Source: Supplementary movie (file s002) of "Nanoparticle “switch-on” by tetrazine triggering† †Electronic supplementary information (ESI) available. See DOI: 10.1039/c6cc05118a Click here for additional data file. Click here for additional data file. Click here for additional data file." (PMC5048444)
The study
The authors make hollow polymer nanoparticles (PEG-b-PAGE, about 150 nm) that can carry the anti-cancer drug doxorubicin. They add a small water-soluble molecule, a tetrazine, that reacts with the polymer, and test how cultured PC3 human prostate cancer cells respond to the particles with and without it.

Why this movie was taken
It belongs to the cell viability tests. The text says videos were made by continuous image capture under a microscope of PC3 cells incubated with empty or doxorubicin-loaded nanoparticles, with and without tetrazine (50 µM in the matching figure), at 37 °C and 5% CO2; the figure experiment lasted 72 hours. Which condition this file shows is not stated and no label identifies it. It is a single greyscale field of a dense culture, apparently transmitted light (probably phase contrast). The cells in the experiment were pre-stained with CellTracker Green, but no colour is seen here. Frame interval, total time and scale are not given; many frames are repeats.

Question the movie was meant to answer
How do the number, shape and behaviour of the PC3 cells change, if at all, during incubation with the nanoparticles?

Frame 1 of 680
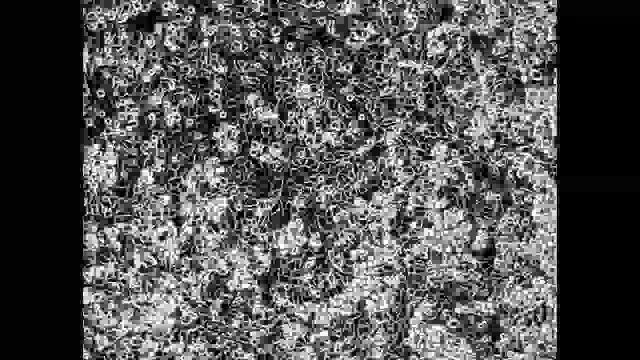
PC3 cells, an adherent line from a prostate cancer bone metastasis, grow here as a crowded population. Such cells normally spread on the dish through integrin adhesions, crawl, and round up briefly to divide; they lack functional p53 but can still be killed by DNA damage. The particles, at about 150 nm, are far too small to see here and probably enter by endocytosis. Doxorubicin released inside a cell would intercalate into DNA and trap topoisomerase II, stalling division and eventually killing the cell. Tetrazine probably reacts with the polymer's allyl groups, making it more hydrophilic and loosening the shell so that cargo escapes. The experiment asks whether particles, drug or tetrazine alter growth and survival, but this file's condition is unknown.

At the start, the cells already cover most of the surface, leaving only small bare gaps. Many in the sparser part of the field appear as compact bright rings with dark centres, consistent with rounded, refractile cells, while thin curved outlines among them suggest flatter, spread ones. Rounding could mean incomplete attachment, mitosis or stress, and one frame cannot separate these. The brighter patches may be crowded or piled-up cells, but coarse compression blurs individual boundaries, so neither viability nor a reliable cell count can be read yet.

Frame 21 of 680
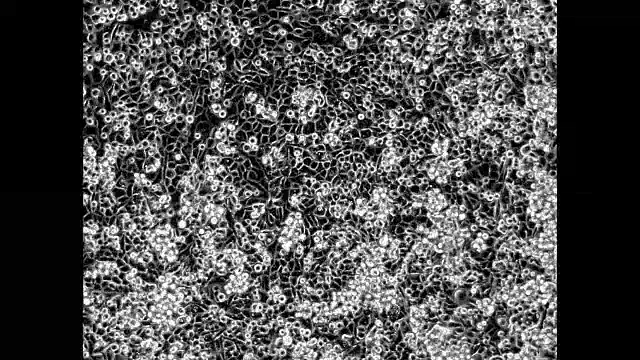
The PC3 population is a nearly confluent sheet carrying many rounded cells, and its overall layout holds over this interval. Between the clusters, spread cells press against one another as a cobblestone of polygonal outlines, so much of the culture is attached, probably through integrin adhesions. The clusters consist of individual bright, round cells, probably loosely attached among or on top of the sheet, where crowding leaves little surface to spread on. Many stay grouped, which fits crowding or cell-to-cell sticking better than synchronous mitosis, though stress or early death remains possible.

Late in the interval, cells near the middle rearrange: some elongated cells lose their earlier outlines and polygonal cells occupy more of the dark space beside them. This probably reflects crawling and spreading. There is no obvious mass detachment or gain in cell number. The general sharpening is compression clearing, and some "bare gaps" in the first note were probably unresolved flat cells.

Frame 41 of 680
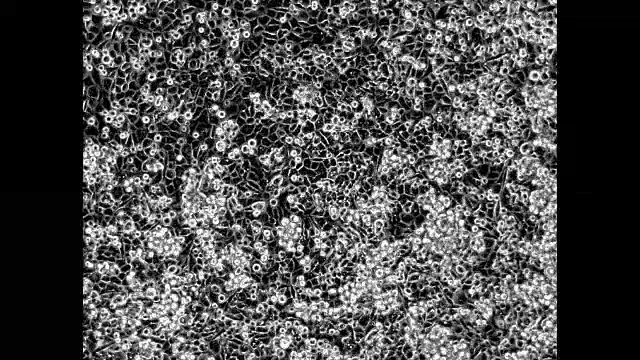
The piled-up PC3 cells are gathering into tighter mounds while the sheet around them keeps remodelling. Right of centre, loosely scattered round cells draw together into a denser mass, and a dark gap beside it widens progressively; a smaller mound near the middle also becomes more compact and rounded. Rounded cells with little grip on the dish probably stick to one another and are carried or pulled together, perhaps by actomyosin tension or by crawling cells beneath. The gap could be exposed dish or very flat cells, so it is not evidence of cell loss.

The attached cells still form a cobblestone, but many individual outlines have changed, so they remain motile. Several round cells, including a small group left of centre, stay round and nearly in place while their neighbours change shape, which weakens brief mitotic rounding as their explanation. I see no clear blebbing, fragmentation or mass detachment, and clustering alone does not reveal a drug effect.

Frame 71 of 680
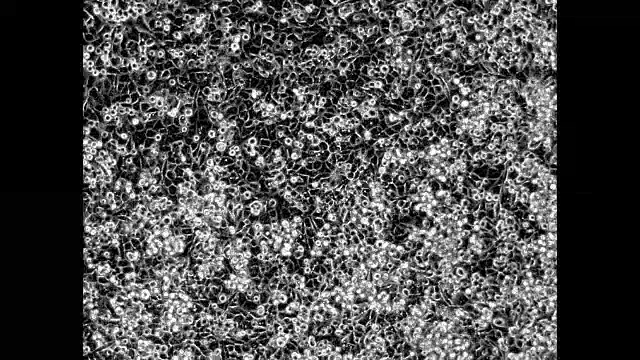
The rounded PC3 cells are now regrouping rather than packing steadily tighter. The compact mound near the middle opens into a looser scatter of round cells, and the large masses below and to the right of it lose some of their sharp borders. The change builds up gradually, which fits weak cell-to-cell adhesion and continual jostling by the motile cells underneath better than sudden detachment. Some round cells may be settling and re-spreading, but I cannot follow one individually through that change.

The dark gap right of centre is partly reoccupied along its edge, so the widening and compaction in the previous note were local and reversible, not a sustained trend. Elsewhere, a cluster of round cells on the left keeps its place while attached neighbours change outline, and the cobblestone looks less regular. Density shows no obvious fall. Persistent rounding could still reflect crowding or stress, so this reshuffling cannot distinguish healthy from drug-treated cells.

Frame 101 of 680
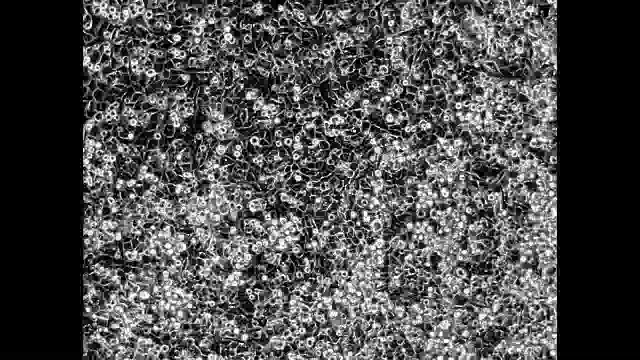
The PC3 cells keep exchanging between compact mounds and looser arrangements, with no obvious change in overall density. The mound near the middle, which had opened into a scatter, draws together again into a dense, rounded mass, so its earlier loosening was temporary. Meanwhile the tight group above and to the right of it loosens, and cells encroach further on the dark gap beside that group. These opposite changes in neighbouring places fit weak cell-to-cell adhesion and local pulling or crowding by motile cells better than a culture-wide contraction or detachment.

Just above the mound, attached cells take on longer, curved outlines lying roughly side by side, probably because they are crawling or stretched by their neighbours. At least two isolated round cells nearby stay round and almost in place throughout, again weakening brief mitosis as their explanation. The final image's coarse compression blurs cell borders, so its apparent roughness is not evidence of blebbing, fragmentation or drug-induced death.

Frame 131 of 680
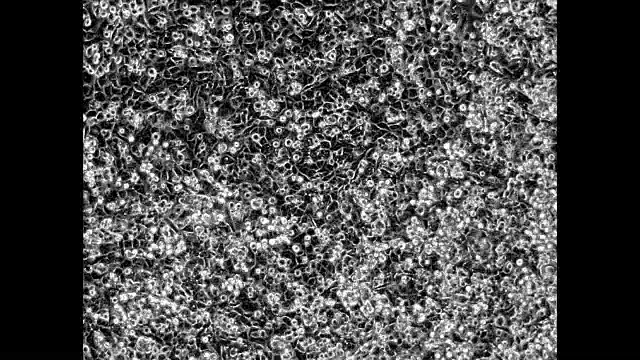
The attached PC3 cells keep filling the available surface while the rounded cells above them regroup. The dark gap right of centre, already shrinking, is now largely occupied by cell outlines. This closure is gradual and probably reflects neighbours crawling and spreading inward, which takes working integrin adhesions and actin-driven protrusion. At least this part of the sheet remains motile, although that does not exclude drug damage, since cells with damaged DNA can keep crawling for some time.

Left of centre below the middle, a compact rounded mound loosens until its border blends into its surroundings, while bright round cells just to its right settle into a short row. Higher on the left, round cells collect into a small new group. This again fits weak sticking and jostling. Several isolated round cells above the mound stay round and nearly fixed, so some rounding is long-lived.

Much of the sharper cell detail is compression clearing, not new cells; no clear death or net density change is visible.

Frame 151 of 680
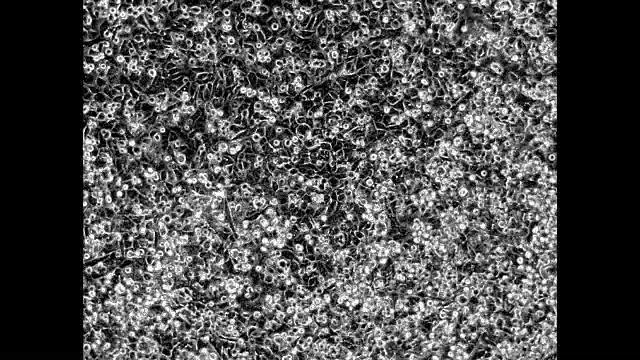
The attached PC3 cells keep changing shape and neighbours, so the sheet is still mechanically active. Near the middle, a bundle of long, slanted cells persists through the first half of the interval, then gives way to shorter, polygonal outlines and a few round cells, so its alignment was temporary. To its lower right, narrow dark streaks and thin elongated outlines appear beside a mound of round cells; another dark slit lengthens left of centre. These probably mark lines of tension where cells stretch or pull apart, though very flat cells would look the same.

Left of centre, the short row of round cells noted earlier merges into a broader, tighter cluster, consistent with weak adhesion and jostling. By contrast, at least two isolated round cells and one larger ring-shaped cell or small group hold their shape and place throughout, so some contacts are stable amid the movement. I see no clear division, fragmentation or mass detachment, and any change in cell number is too small to judge.

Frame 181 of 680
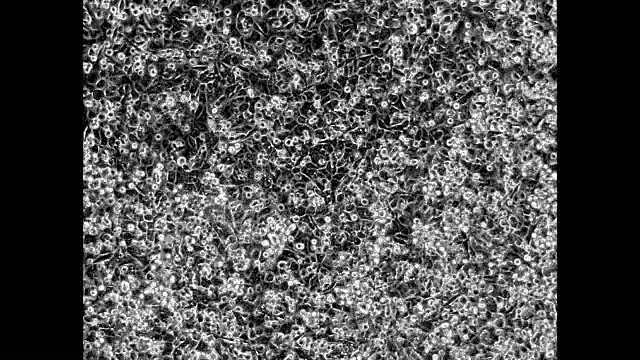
The PC3 sheet keeps opening and closing locally as its cells pull on one another. The thin dark streaks to the lower right of the middle broaden into a dark patch beside the mound of round cells, while the slit left of centre persists at first, then becomes faint as cell outlines crowd around it. Shifting actomyosin tension probably opens such lines where contacts yield, and spreading neighbours close them. Very flat cells could also look like gaps.

Just below the middle, scattered round cells draw into a tighter mound with a dark margin on its right, again consistent with weak sticking and jostling. Above it, attached cells settle into larger polygonal outlines, so they remain well spread and keep reshaping.

Left of centre, the ring-shaped cell or small group stays put. One of two adjacent round cells above it is lost from view while its partner remains; it may have moved, flattened or detached. I see no widespread fragmentation, mass loss or clear division, so the treatment effect remains unresolved.

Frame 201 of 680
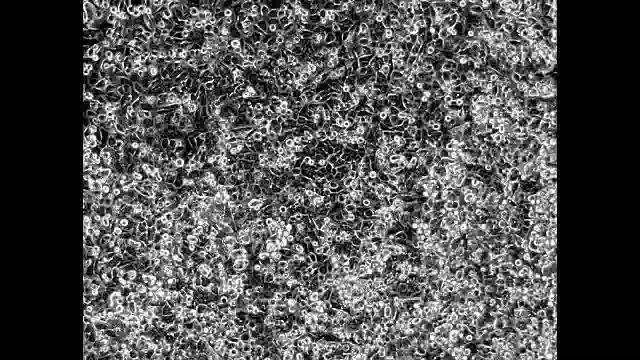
The attached PC3 cells keep remodelling locally while parts of the rounded population hold together. The dark patch that had opened to the lower right of the middle narrows as cell outlines encroach on it, so that opening was also reversible, probably closed by spreading or by neighbours being pushed in. Just below the middle, the mound keeps its tight core of round cells, but the dark margin on its right fills with outlines, suggesting that spread cells move up against it without dispersing it.

In the central cobblestone, two round cells now sit side by side where one stood out before. This could be a division or a neighbour arriving; no cleavage furrow is resolved. Left of centre, the long-lived ring-shaped cell or small group still holds its place, again too persistent for ordinary mitotic rounding.

Density looks unchanged. Coarse compression at the end blurs borders, so apparent graininess is not evidence of cell death.

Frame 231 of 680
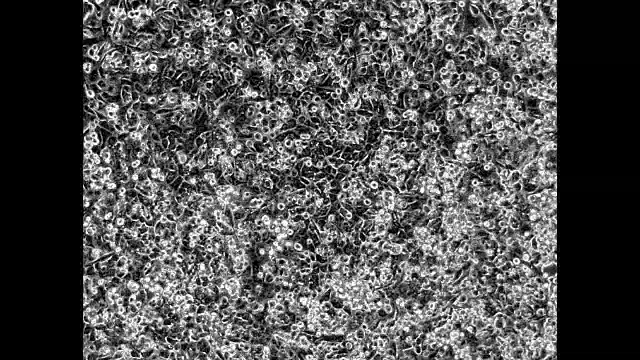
The rounded PC3 cells left of centre, below the middle, come apart as a group while staying round. Their tight cluster holds as a bright mass through most of the interval, then resolves late into separate round cells with darker space between them. Weak cell-to-cell contacts probably yield as motile neighbours shift beneath them. Loss of contacts through stress is possible, but the cells keep smooth, bright outlines without clear fragmentation.

Just to their left, stacked round cells consolidate into a longer, continuous strip bordered by a narrow dark slit, so merging and dispersal occur side by side. Local tension or crowding fits this better than one culture-wide response. The long-lived ring-shaped cell or group above stays in place but becomes less distinct by the end, perhaps beginning to flatten.

In the central cobblestone, only one of the two adjacent round cells still stands out, so their pairing remains weak evidence for division. No net loss of cells is evident.

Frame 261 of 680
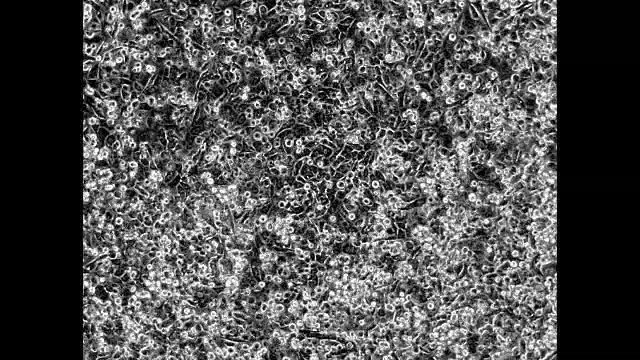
The rounded PC3 cells left of centre, just below the middle, briefly regroup and then largely drop out of view as a bright cluster. Having come apart in the previous interval, they draw together again, but by the end only a few bright round cells remain among duller outlines. They may have re-spread, rolled away or detached; no fragments are seen. Farther left, a dense bright mass loosens late into separate round cells.

Meanwhile, more isolated round cells stand out in the lower part of the central cobblestone, several spaced apart rather than clumped. They could be attached cells rounding for mitosis or under stress, or loose cells arriving from nearby groups. I see no cleavage furrow or blebbing to decide.

Between these areas, a smooth, straight-edged patch becomes clearer, probably a very flat cell or stretched cells. New thin streaks right of centre also suggest local tension. Overall density shows no clear fall, so the treatment effect remains unresolved.

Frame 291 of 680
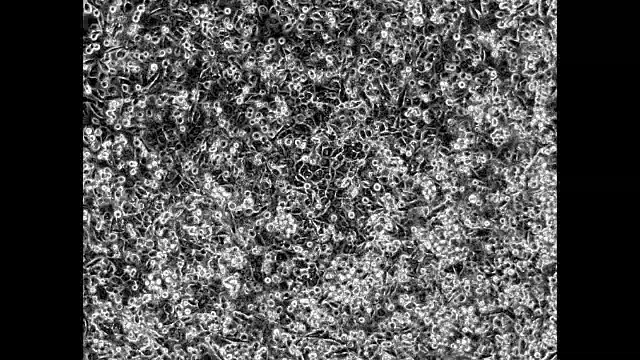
The rounded PC3 cells keep regrouping, while some attached cells beneath them hold their shape. Just below and left of the middle, loose round cells draw into a compact mound early in the interval and it persists to the end. Farther left, a scattered bright group also tightens, whereas the dense mass toward the upper right loosens into more separate round cells. This again fits weak cell-to-cell sticking and local jostling.

In the central cobblestone, at least three of the isolated round cells noted earlier remain round and nearly in place, while others disappear from view. The persistent ones are therefore less likely to be ordinary mitoses, although the unknown frame interval limits that argument; stress or poor attachment remains possible.

On the left, thin cells radiating from one spot and a long slanted cell above them keep their places, suggesting stable local adhesion or tension. The dark streaks right of centre largely disappear, so those openings were temporary. No clear population loss or fragmentation is visible.

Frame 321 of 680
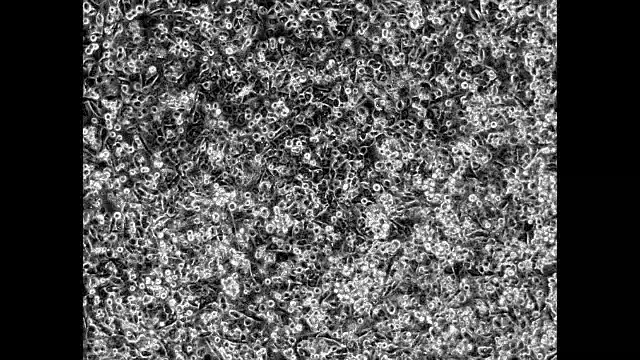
The central cobblestone, the last large patch of polygonal PC3 cells, breaks up during this interval. At its start, thin shared borders still enclose dark, well-spread cells in the middle of the field; by its end most outlines there are small, short and closely set, with more round ones among them. The cells are probably losing spread area and shared contacts. In other work PC-3 cells make no detectable α-catenin, the protein that helps link cadherin contacts to actin (PMC3864842), so such contacts are expected to be weak. Crowding, stress or drug could each trigger the change.

Contacts also reorganise elsewhere. The thin cells radiating from one spot on the left become shorter and harder to trace, so the earlier note overstated their stability, and a long slanted streak appears above and to their left. Just below and right of the middle, loose round cells draw into a compact mound, and at the very end a dark, elongated gap opens just below and left of the middle.

At least three isolated round cells, one of them in the former cobblestone, stay round and nearly in place. I see no clear division, fragmentation or fall in density.

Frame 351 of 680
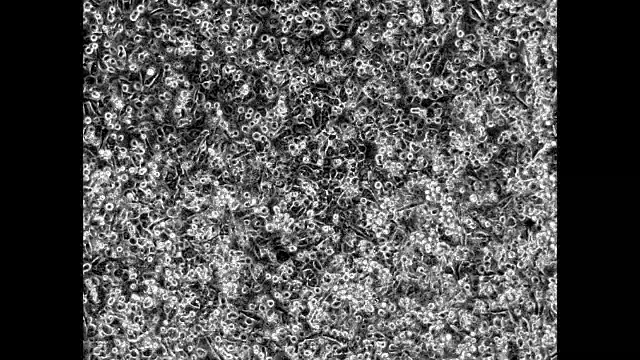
The attached PC3 cells are pulling apart at a few points and closing up at others. The dark gap just below and left of the middle, already open as an elongated slit at the start, widens to roughly twice its area, and a small star-shaped one near the right edge darkens and sharpens. Both persist to the end, consistent with weak contacts yielding under actomyosin tension, although a very flat cell could look similar. On the far left, cell outlines fill a smooth dark patch early on, probably as neighbours spread inward.

The long slanted streak there fades midway, so it was temporary, while slender cells to its right become clearer and hold their alignment. The compact round mound left of centre, low in the field, broadens and loses its border, and the mound just right of the middle also loosens. To the latter's upper right, round cells gather, again suggesting weak adhesion.

In the middle of the field the small, closely set outlines do not return to a clear cobblestone, so the loss of spreading there lasts. One isolated round cell on the left drifts slightly but stays round, as does another in the former central cobblestone. I see no clear division, fragmentation or net cell loss.

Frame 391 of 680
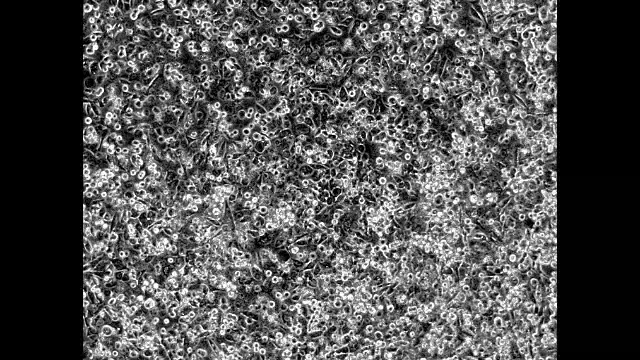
The rounded PC3 cells in the lower left lose contact with one another while attached cells above them stretch along new lines. A dense bright mass there breaks up early into separate round cells, which are more scattered by the end but still smooth-edged, consistent with weak cell-to-cell adhesion rather than fragmentation. Just above it, a long thin streak emerges midway and persists beside a shorter slanted one, probably a stretched cell or a line where neighbours pull apart under actomyosin tension.

Just left of the middle, round cells instead draw into a tighter cluster. The gap below that cluster narrows to a compact core of about half its starting area or less, so neighbours probably encroach on its irregular margin without closing it. The star-shaped gap near the right edge also narrows late. One very bright round cell at the upper left disappears late; it may have detached, moved or flattened. I see no clear division or culture-wide loss, so the treatment effect remains unresolved.

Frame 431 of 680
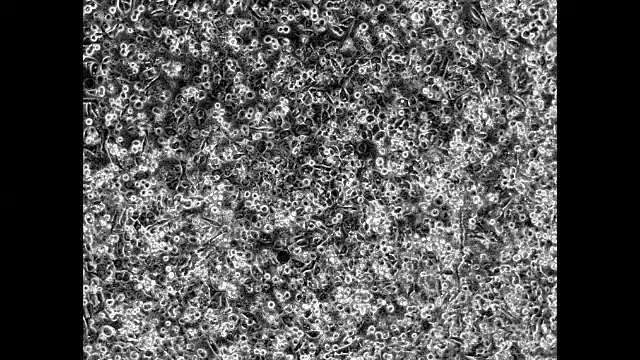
The attached PC3 cells shift their stretch from one line to another rather than relaxing. Left of centre, the long, steep streak noted earlier shortens, then is gone by the late part of the interval. Nearby slanted streaks become longer and clearer, and a long, nearly upright one stands out in the lower right. These are probably elongated cells or contact lines under actomyosin tension, reoriented as neighbours move. Farther up on the left, a curved, slender cell comes to border a smooth dark patch, perhaps exposed dish or a very flat cell.

The cluster just left of the middle, which had tightened, loosens again into separate round cells, consistent with weak adhesion. The rounded gap below it stays put and becomes more sharply circular. Such persistence without infilling makes a simple tear less certain; a very flat cell or fluid-filled space is possible.

No clear division, fragmentation or net cell loss is visible.

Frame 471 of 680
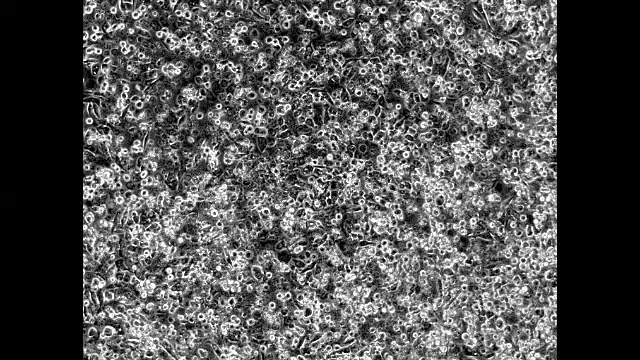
The attached PC3 cells open new gaps on the right while releasing earlier lines of stretch. Among the cells there, a small dark spot appears partway through, enlarges into a rounded gap and persists to the end; a second, smaller one emerges late to its lower left. Contacts probably yield under actomyosin tension, although local detachment or a very flat cell could look the same. Between them, slender cells lying roughly crosswise stay stretched, while the nearly upright streak nearby fades early.

The slanted streaks left of centre persist through the middle of the interval, then largely disappear as shorter and rounder outlines take their place. The circular gap just below and left of the middle narrows by about a third, then regains much of that area by the end with a less round edge. Neighbours probably press on its margin but do not close it, which leaves a weak contact, a very flat cell and a fluid-filled space all possible.

Smooth, round cells remain abundant, with no clear division or fragmentation. A few new gaps do not show culture-wide loss or a drug effect.

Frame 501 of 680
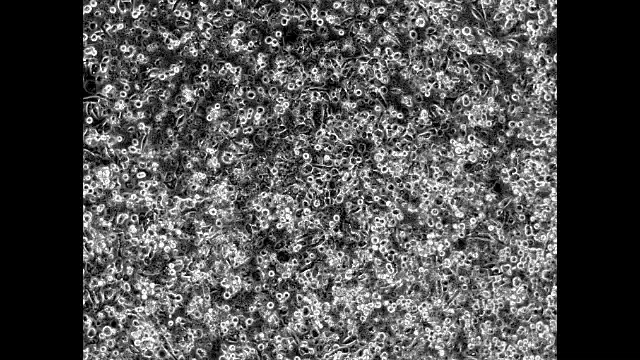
The attached PC3 cells hold several gaps open while rounded cells regroup around them. The gap just below and left of the middle regains a smooth, circular edge by the second half of the interval and keeps it, with little change in area. Its persistence at one site suggests a locally weak contact or a very flat cell, though a fluid-filled space is also possible. The two gaps on the right also remain, with slender cells still stretched between them. Near the top, left of centre, a dark patch opens early and persists, probably where cells pull apart under actomyosin tension or loose cells move off.

In the lower left, scattered round cells draw into a rosette by mid-interval, then lose its crisp outline late. Above the circular gap, small round cells gather into a mound by the end, again consistent with weak adhesion. Most stay smooth-edged; I see no clear division, fragmentation or culture-wide loss.

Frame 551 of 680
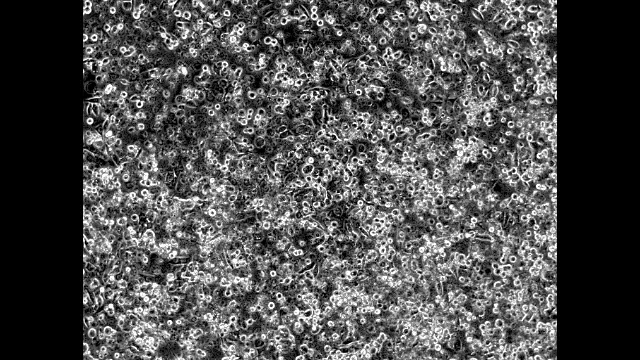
The attached PC3 cells close one long-lasting gap while separating at other points. The circular gap just below and left of the middle persists at first, then is replaced fairly abruptly by cell outlines before mid-interval and does not reopen. Neighbours probably spread or were pushed into it, so the fluid-filled space raised earlier, if it existed, was not permanent. The mound of round cells just above it also loosens, leaving fewer bright cells among duller outlines; some may have flattened, moved or detached.

Farther left, a dark patch crossed by slender cells opens around mid-interval and persists, and another widens later above and right of the middle. Both fit contacts yielding under actomyosin tension, or very flat cells. The gap near the top also remains.

Two isolated round cells below the closed gap stay round and almost fixed throughout, again too persistent to suggest ordinary mitosis. I see no clear fragmentation or culture-wide loss, so a drug effect remains unresolved.

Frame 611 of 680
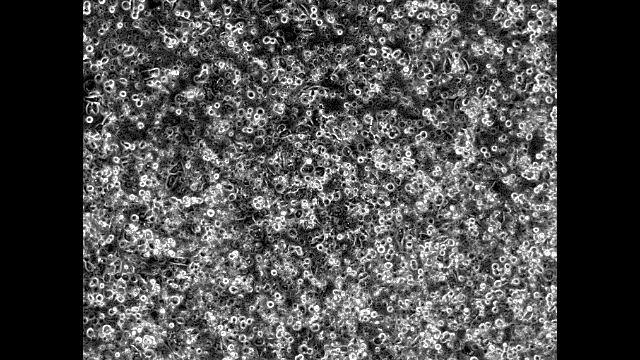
The PC3 cells have become sluggish, and most resolved outlines are now separate rings rather than a joined sheet. From one image to the next the field changes less than in any earlier interval: images three steps apart resemble each other almost twice as closely as at the start. Rounded, poorly spread cells would crawl little, so the quieting fits the loss of spreading, but crowding or ageing of the culture could also slow them.

Gaps still change locally. A dark patch above the middle enlarges in the second half of the interval, and another appears late near the right edge; both persist. Contacts there probably yield, or cells shrink away from one another, though flat cells could look similar. The crosswise slender cells lower on the right are no longer distinguishable, another sign that elongated cells are being lost. In the lower left, slender cells still cross the dark patch, and round cells along its upper border draw into a more continuous row. The bright mass right of the middle instead loosens.

The two isolated round cells low in the field remain round and nearly fixed. With no clear fragmentation or culture-wide loss, rounding and slowing alone do not identify drug toxicity.

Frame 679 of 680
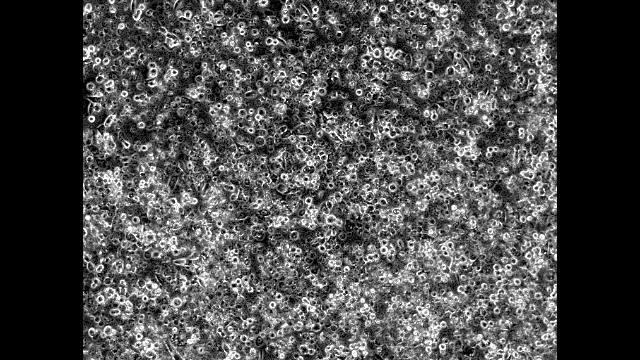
The PC3 cells end the movie largely round and slow-moving, with only local remodelling left. About half of the round cells are found at the same spot six images later, against about a fifth at the start, and few polygonal or long outlines remain. Many rings are small and dim and lie between the brighter ones; they are probably the former flat cells, now rounded or shrunken, though this cannot be traced cell by cell.

One striking exception is a sharp dark gap that appears abruptly past mid-interval just below and right of the middle, then becomes smaller and fainter as outlines move in. A contact or loosely held cell probably gave way, with neighbours being pushed or spreading into the space. The gap near the right edge also becomes indistinct, while the patch above the middle remains. At the upper left, angular outlines give way to two stacked round cells, which could be rounding, division or cells shifting; no furrow is resolved. Near the top, right of the middle, round cells form a tighter row.

The culture is still dense, with no clear mass loss, and fine specks are no more numerous than early on, so the grainy look is poor evidence of fragmentation. Without a known condition, the movie cannot show whether particles, drug or tetrazine caused the rounding.

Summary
PC3 cells hold their shape by balancing integrin adhesion to the dish against actomyosin tension and contacts with neighbours; losing grip lets them round up. In other work PC-3 cells make no detectable α-catenin (PMC3864842), so weak cell-to-cell contacts are expected. The movie holds 68 distinct images, each shown for about ten frames. If they span the 72 hours of the matching figure, they are roughly an hour apart, but this is unconfirmed, so times are frame numbers. Early on, attached cells form a polygonal cobblestone with rounded cells clustered on and among it. Mounds gather and disperse and gaps open and close, but two slower trends run beneath. First, spreading is lost: upper-left polygons give way to slender cells by about frames 175–215 and then mostly to rings by 255–345; the central cobblestone lasts to about 291 and breaks up by 311–345; by 679 most resolved cells are separate rings, many small and dim. Second, the cells slow: the share of round cells found at the same spot six images later rises from about a fifth to about half. The culture stays densely packed.

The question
The movie answers partly for shape and behaviour, but not for treatment effect. Shape changes: polygons and long cells are replaced by rounded ones. Behaviour changes from regrouping and gap remodelling to relative stillness. Number is unresolved: there is no obvious mass loss, piled cells prevent a true count, and I saw no confirmed division. The paper's other movie, also of unstated condition, helps: its cells become slender and aligned and stay so to the end, while their movement slows too. Slowing is therefore not specific to this culture, but the widespread rounding is not simply what happens with time under the microscope. This culture began with more piled-up cells, so crowding or exhausted medium remains possible beside doxorubicin, particle or tetrazine stress; a focus shift is less likely but not excluded. Rounded cells are not necessarily dead. In other work doxorubicin starts apoptosis in p53-null PC3 cells, but the response stalls even as the dose rises (PMC9184497), so rounding without mass death would not exclude the drug. The unknown conditions prevent choosing.

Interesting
1. The attached sheet loses spreading region by region: the central cobblestone outlasts that at the upper left by many images and then breaks up within a few (about 291–345). This could mean staged loss of adhesion, or local crowding. Confidence is high for the shape change, moderate for its order, low for cause. Tracking labelled cells with actin and paxillin reporters, at several densities with untreated controls, would test it.

2. Some round cells stay nearly fixed for a very long time: one low in the field from about frame 301 to the end (38 images) and one near the left edge from about 351 (33 images). If images are about an hour apart, this far exceeds an ordinary mitosis; they may be poorly attached, arrested or dying. Confidence in persistence is high, in cause low. A histone reporter, phospho-histone H3 and caspase or membrane-permeability dyes would separate these.

3. A gap just below and left of the middle opens by 321, keeps its site for 20 images while its outline changes, and closes between 511 and 521, within one image step. It could be a weak contact, a very flat cell or a fluid-filled space. Confidence in timing is high, in cause low. Confocal stacks with membrane dye and myosin inhibition would help.

